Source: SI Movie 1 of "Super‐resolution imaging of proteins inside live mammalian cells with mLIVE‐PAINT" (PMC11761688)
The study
The authors adapt LIVE-PAINT, a single-molecule localization method first used in yeast, to live mammalian cells. The target protein carries one peptide of a coiled-coil pair (101B); the partner peptide (101A) is fused to the fluorescent protein mNeonGreen and binds it transiently. Individual binding events are localized to build an image.

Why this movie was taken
It is the example of a cytoplasmic target. Live human SH-SY5Y neuroblastoma cells stably expressing doxycycline-inducible mNeonGreen-101A were transiently transfected with TOM20-101B, which labels mitochondria, and imaged by TIRF (488 nm laser, 50 ms exposures, stage at 30°C). The single panel is a small region shown as a reconstruction, not raw fluorescence: the colour scale runs black, red, yellow, white with increasing density of localizations (precision threshold <30 nm). Each frame pools 25 s of data, and the window advances 0.5 s per frame, so neighbouring frames share most of their data. Printed clock (min:s) 00:00 to 01:15. Scale bar 1 µm.

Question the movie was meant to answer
What can be seen of the position and shape of the labelled mitochondria over the imaging period?

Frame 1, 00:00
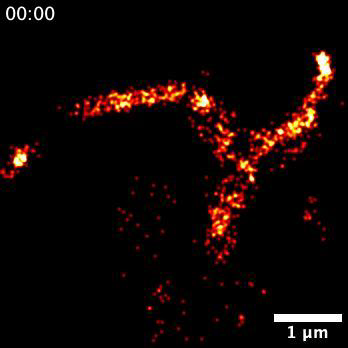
The system is the mitochondrial network of a live neuroblastoma cell, outlined by TOM20, an import receptor anchored in the outer membrane with its main domain facing the cytosol. That orientation should leave the 101B tag accessible to cytosolic mNeonGreen-101A. Each transient binding marks a point on the organelle surface, and exchange with unbound probe can renew the signal. Mitochondria are generally mobile tubules, pulled along the cytoskeleton by motors and remodelled by fusion and fission. The experiment asks whether probe exchange can follow their position and shape over about a minute.

At the start, the mitochondria near the coverslip are elongated. Three arms, roughly 0.3–0.4 µm wide, converge in a Y, and the upper-left arm bends into a segment about 1.5 µm long. This could be one branched mitochondrion or separate tubules touching or overlapping; one reconstruction cannot show whether their membranes are continuous. The narrow gap at the bend could be a real break, a stretch lifted out of the TIRF field, or too few binding events. Dense patches at the bend and far tip may reflect more TOM20, membrane closer to the glass, or a part that stayed still during the 25 s pooled here. Scattered localizations below the Y are too sparse to define an organelle.

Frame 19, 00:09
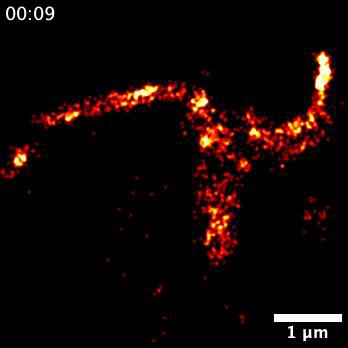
The mitochondria are changing shape locally. The left tubule's free end reaches about 0.5 µm farther outward, mostly by 00:06. New binding gathers at this advancing end and near the bend, while the stretch between gains almost none and rests on older data. A motor pulling the tip along a microtubule could probably do this; in other mammalian cells KIF5B extends thin mitochondrial tubules that can also retract (PMC7478960). Membrane settling into the TIRF field, or a separate piece moving outward, would look similar. The small cluster beyond that tip gains no new binding, so its stillness says nothing about stage drift.

At the Y, the tubules rearrange. New binding follows two separate paths. One runs from the bend straight into the lower arm, whose upper part now lies about 0.3 µm toward the left tubule's side of its old course. The other follows the right arm, whose inner end has moved away from the old meeting point and whose curve sharpens. The old junction spot gains no binding, so it is a fading trace of where membrane was. This could be fission, but touching tubules sliding apart or a bridge leaving the TIRF field fits equally well. About two-thirds of the localizations are shared with 00:00, so the broadened stretches may combine old and new positions.

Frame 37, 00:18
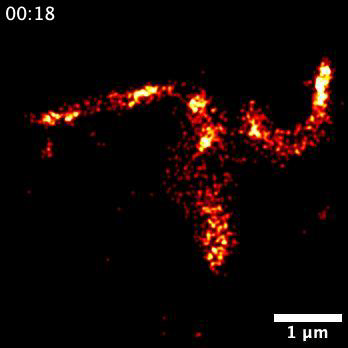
The right-hand mitochondrion now looks separate from its neighbours. The last junction spot is gone by 00:12, and by 00:18 only sparse localizations remain in a gap of roughly 0.3–0.4 µm. With little new binding there, the bridge has probably left the TIRF field or parted, but fission and touching tubules sliding apart still cannot be distinguished. The same tubule settles into a deeper U as its inner-side strand fades and the outer one persists, so the earlier breadth was probably two successive positions pooled together. Its far tip draws back about 0.1 µm.

The lower arm begins to bow. From about 00:11 new binding along its upper part lies some 0.4 µm to the left tubule's side of its earlier course, while its end advances about 0.1 µm. The stretch looks only faintly spread because older localizations still mark the straight path, but the membrane has probably already buckled or been pulled sideways. The bend still receives some binding in the same place, so this is local remodelling rather than drift.

The small cluster beyond the left tip vanishes by 00:16 as its localizations expire without renewal. Binding at the tubule's outer end stops by about 00:14, and a faint spot begins below it by 00:17.

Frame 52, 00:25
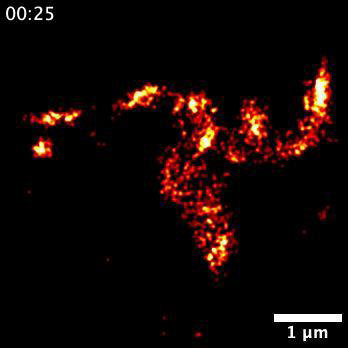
The mitochondrial network keeps remodelling. The upper part of the lower arm bows farther: new binding now falls about 0.2 µm beyond that of the previous interval and builds a curved edge running back toward the junction, while localizations along the old straighter course thin. The membrane is probably buckling or being pulled sideways, with old and new positions still pooled.

New binding also enters the gap beside the junction, first as a small spot by 00:20, then as a sparse strand toward the right tubule. This makes that tubule's separation less certain: membrane may have swung back or re-entered the TIRF field, and fusion is not shown. The tubule's densely labelled far end withdraws about 0.2 µm, mostly after 00:22, leaving a sparse tail at the old tip.

The left tubule loses its middle stretch, leaving a gap of roughly 0.5 µm as old localizations expire where almost no binding has entered since the start. Fission, lifting from the coverslip or sparse binding could explain it. A compact cluster builds about 0.5 µm below its tip. It began about two seconds after binding at that tip stopped, so a displaced end is plausible, though a separate small mitochondrion is not excluded.

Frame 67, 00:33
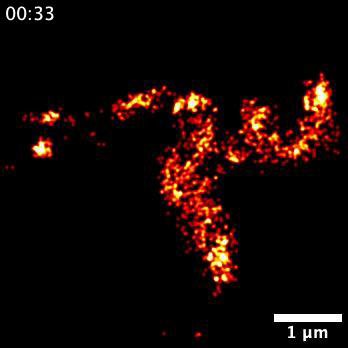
The lower mitochondrial arm keeps extending away from the junction: its densely labelled end advances about 0.2 µm, with a few localizations farther out by 00:32. Binding also fills in along the bowed upper stretch, so the bend is now a sustained shape, although about two-thirds of the data are still shared with 00:25. Motor pulling or more membrane settling into the TIRF field could explain both.

The right tubule's far tip withdraws another 0.2 µm, mostly by 00:28, while binding fills the base of its U. Its two limbs now look joined, so it is probably one curved organelle that is shortening or tilting at its tip. The link to the junction remains sparse.

The lower dense patch at the bend fades after 00:30 while the upper one strengthens. Its earlier steadiness may therefore have reflected a burst of binding, not a fixed TOM20-rich site. The left tubule's outer piece shrinks to a spot, through lifting, movement or sparse binding; fission is not shown.

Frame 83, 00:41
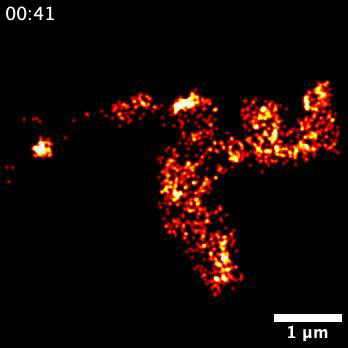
The right-hand mitochondrion is becoming a thicker, shallower U. Binding fills its base and broadens its inner limb toward the outer one, while its far tip thins and withdraws about 0.1 µm, mostly by 00:34. The tubule is probably being pulled or flexing, with more of its base entering the TIRF field. A modest chain of localizations now links it to the junction, further weakening my earlier reading of separation, although membrane continuity or fusion remains unproven.

The neck between the bend and junction fades early, as the right tubule gains signal. Probe loss alone would not explain this contrast; lifting, displacement or uneven binding could. The lower arm spreads leftward midway from about 00:37, and its end broadens without advancing, so its extension has paused.

The left tubule's outer spot fades to scattered localizations by about 00:37, and its inner piece thins away from the bend. The compact cluster below holds its place, but shared data could account for that.

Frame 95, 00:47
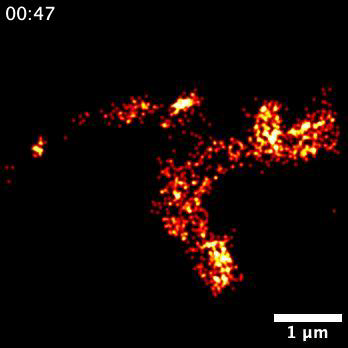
The right-hand mitochondrion is flattening from a U into a shallower, more compact shape. Its far tip thins and then loses its last dense patch between 00:45 and 00:46, so the well-labelled end now sits about 0.4 µm back. From 00:43, new binding builds a strand across the former hollow of the U. Meanwhile the inner limb's junction-facing side fades and its opposite side strengthens, a shift of roughly 0.1–0.2 µm. Expiring localizations explain the losses but not the new strand, so the membrane has probably bent or been pulled into a new position, with some tilting possible.

The bend's neck thins to scattered points, while the chain from junction to right tubule persists but gains little, so it may be partly older data. The lower arm's end grows denser without advancing, above a narrower waist; fission is not shown.

The compact cluster on the left shrinks mainly by 00:44–00:45, so its earlier stability was probably a brief binding burst retained by pooling rather than a settled small mitochondrion.

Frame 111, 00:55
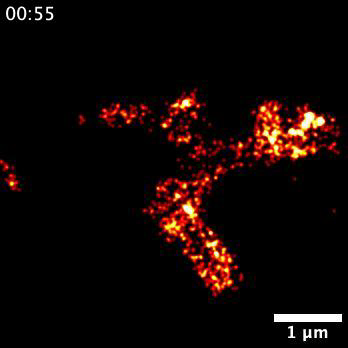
The mitochondrial network holds its overall layout while binding shifts along it. In the right tubule, a compact hotspot flares on the new strand, mostly by 00:49–00:51, and the base gains signal, while localizations at the old far tip expire. The organelle has kept its shorter, shallower form. The hotspot is probably repeated or prolonged probe binding at a few sites, or membrane pressed close to the glass, rather than newly imported TOM20.

New binding below the bend by 00:49–00:51 forms a sparse, hooked path toward the junction. The thinned neck may therefore have been displaced or poorly sampled rather than severed. The link from junction to right tubule thins, so its continuity remains unresolved.

The lower arm's waist fills and its end loses its dense excess without advancing, which weakens any case for fission there. A hotspot appears midway after 00:52.

The left cluster vanishes by 00:51, and another builds about 0.6 µm farther out; whether one object moved or two bound probe separately is unclear.

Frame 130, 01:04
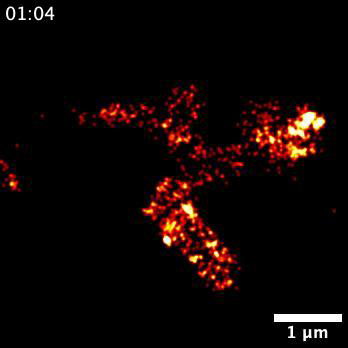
The mitochondria hold their layout, but new binding becomes scarce across the whole field. It falls after 00:56 to roughly a quarter of its earlier rate by 01:00–01:02, then only partly recovers. Fewer available probes or poorer detection near the coverslip could cause this, so thinning here is not by itself evidence that membrane left.

The right tubule's inner limb fades steadily from about 00:58, most strongly at its upper end, so little of the U remains. It received new binding until about 00:58, then declined with the rest, while a dense earlier set of localizations expired. Bending away or lifting from the TIRF field remains possible but is not needed. Its base persists more weakly. The existing hotspot on the strand pauses, then gains more binding after 01:01, perhaps at a few nearly stationary sites.

At the bend, the upper dense patch disperses by 01:00. It strengthened just after 00:30, so its loss fits a binding burst expiring from the 25 s pool rather than membrane leaving.

The stronger strand atop the lower arm thins, leaving two sparse tracks toward the right tubule, roughly 0.25–0.3 µm apart. They could be opposite edges of one tubule or separate membranes. The lower arm keeps its bow; a left-edge hotspot appears by 00:58. Its outer half gains very little new binding through most of the interval and thins without clearly retracting.

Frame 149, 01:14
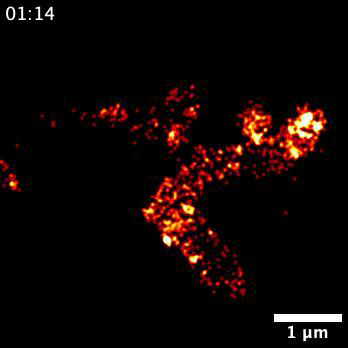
The right-hand mitochondrion regains a U-like outline. From about 01:07–01:09, new binding rebuilds its inner limb as a compact lobe about 0.4 µm wide, while localizations thin in the hollow beside the persistent hotspot. The lobe lies roughly 0.2 µm nearer the junction than the limb it replaces, so the membrane has probably flexed sideways. Binding recovers across the field at the same time, so the limb need not have left the coverslip while it was faint.

The two tracks linking this tubule to the lower arm gain binding, mostly in a burst after 01:11, and stay parallel about 0.25 µm apart. They now continue into the bowed upper arm, so I favour opposite edges of one outer membrane over separate tubules. Fusion is still not shown.

The lower arm's outer half fades sharply after 01:09, first along its right side. This is a dense older set of localizations expiring where little binding had entered since about 00:52. Binding there dropped while other parts were still well labelled, so that half probably lifted or shifted before the field-wide lull. Some new localizations return near its end after 01:12, reaching about 0.1 µm farther out, so membrane is still present there. The bend breaks into sparse patches without proving fission. Overall, the mitochondria kept their general layout while bending and repositioning locally.

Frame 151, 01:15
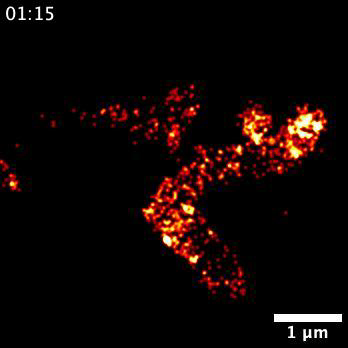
The mitochondria do not visibly change position or shape over this last second. The right tubule keeps its rebuilt U, the paired tracks still lead into the bowed lower arm, and that arm's outer half stays sparse with its end in place. About 96% of the localizations are shared with 01:14, so this stability says little about movement within that second.

The few differences fit ordinary turnover of the pooled data as probe binds and old localizations expire: the left tubule's remaining patch thins slightly, while a few points are added along the lower edge of the right tubule's base and the left edge of the lower arm.

Binding that continued to be recorded late in the movie shows that exchange could still outline the organelles after more than a minute. Over that time they probably flexed and shifted locally, by a few tenths of a micrometre in most places and up to about 0.8 µm at the right tubule's tip, but neither fission nor fusion was established.

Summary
TOM20-101B marks the mitochondrial outer membrane. Cytosolic mNeonGreen-101A binds it transiently, so successive binding events trace the organelles while exchange can renew the signal. At 00:00, three tubular arms met in a Y. By 00:09 new binding ran from the bend straight into the lower arm, and the right arm had become a separate path. The lower arm then bowed outward from about 00:11, and by 00:25 the left tubule showed a gap and a sparse link had returned between the right tubule and the junction. By 00:41 the lower arm's end lay about 0.5 µm farther out and the right tubule was a thicker U. Its tip lost its last dense patch by about 00:47, although little new binding had reached that tip since about 00:24. New binding fell across the whole field around 01:00 and then recovered, so the fading and return of the U's inner limb partly reflect binding rate. By 01:15, paired tracks joined the right tubule to the bowed arm, while the left tubule and the arm's outer half were sparse. Cytoskeletal pulling and membrane bending probably drove the movements, although tilting out of the TIRF field and uneven binding also contribute uncertainty.

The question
The movie answers this partly. The mitochondria stay elongated and keep their general neighbourhood, but they bend and reposition. Frames 00:00, 00:25 and 01:15 share no localizations, so they are the best comparison. Between the first and last, the right tip sits about 0.8 µm farther back, the lower arm's middle shifts sideways by roughly 0.7 µm, and its end lies about 0.5 µm farther out. Different parts move in different directions, which argues against simple stage drift. Pooling over 25 s delays apparent losses, so a stretch can look present for up to 25 s after its last binding; newly added localizations show movement sooner, as with the bowing arm. Membrane continuity, fission and fusion remain unresolved.

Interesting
1. The junction seems to change partners. New binding follows bend to lower arm up to 00:09, but right tubule to lower arm around 00:30–00:35 and again after 01:05. This could be remodelling, or tubules sliding past each other. Confidence is moderate for the change in path and low for a change in membrane continuity. Matrix photoactivation with 3D live imaging would test whether their contents are shared.

2. The lower arm looks wider late on, about 0.6 µm against 0.4 µm. Newly added localizations taken in 5 s batches still give about 0.5 µm late against 0.3–0.4 µm early, so pooled motion is probably not the whole reason. The linking tracks run parallel about 0.25 µm apart (01:04, 01:15). The tubule may be swelling, flattening or presenting more surface to the coverslip, with the tracks as its membrane edges. Confidence is moderate for the widening and low for swelling. A matrix marker and 3D imaging would help.

3. Compact hotspots appear and later fade, such as the bend patch at 00:41. They could be TOM20 clusters or prolonged binding at a few sites. The bend patch brightened in a few seconds and disappeared about 25 s later without renewal, so I favour binding bursts, with moderate confidence. Localization timestamps and a directly labelled TOM20 would separate these, and a non-binding probe would reveal background.

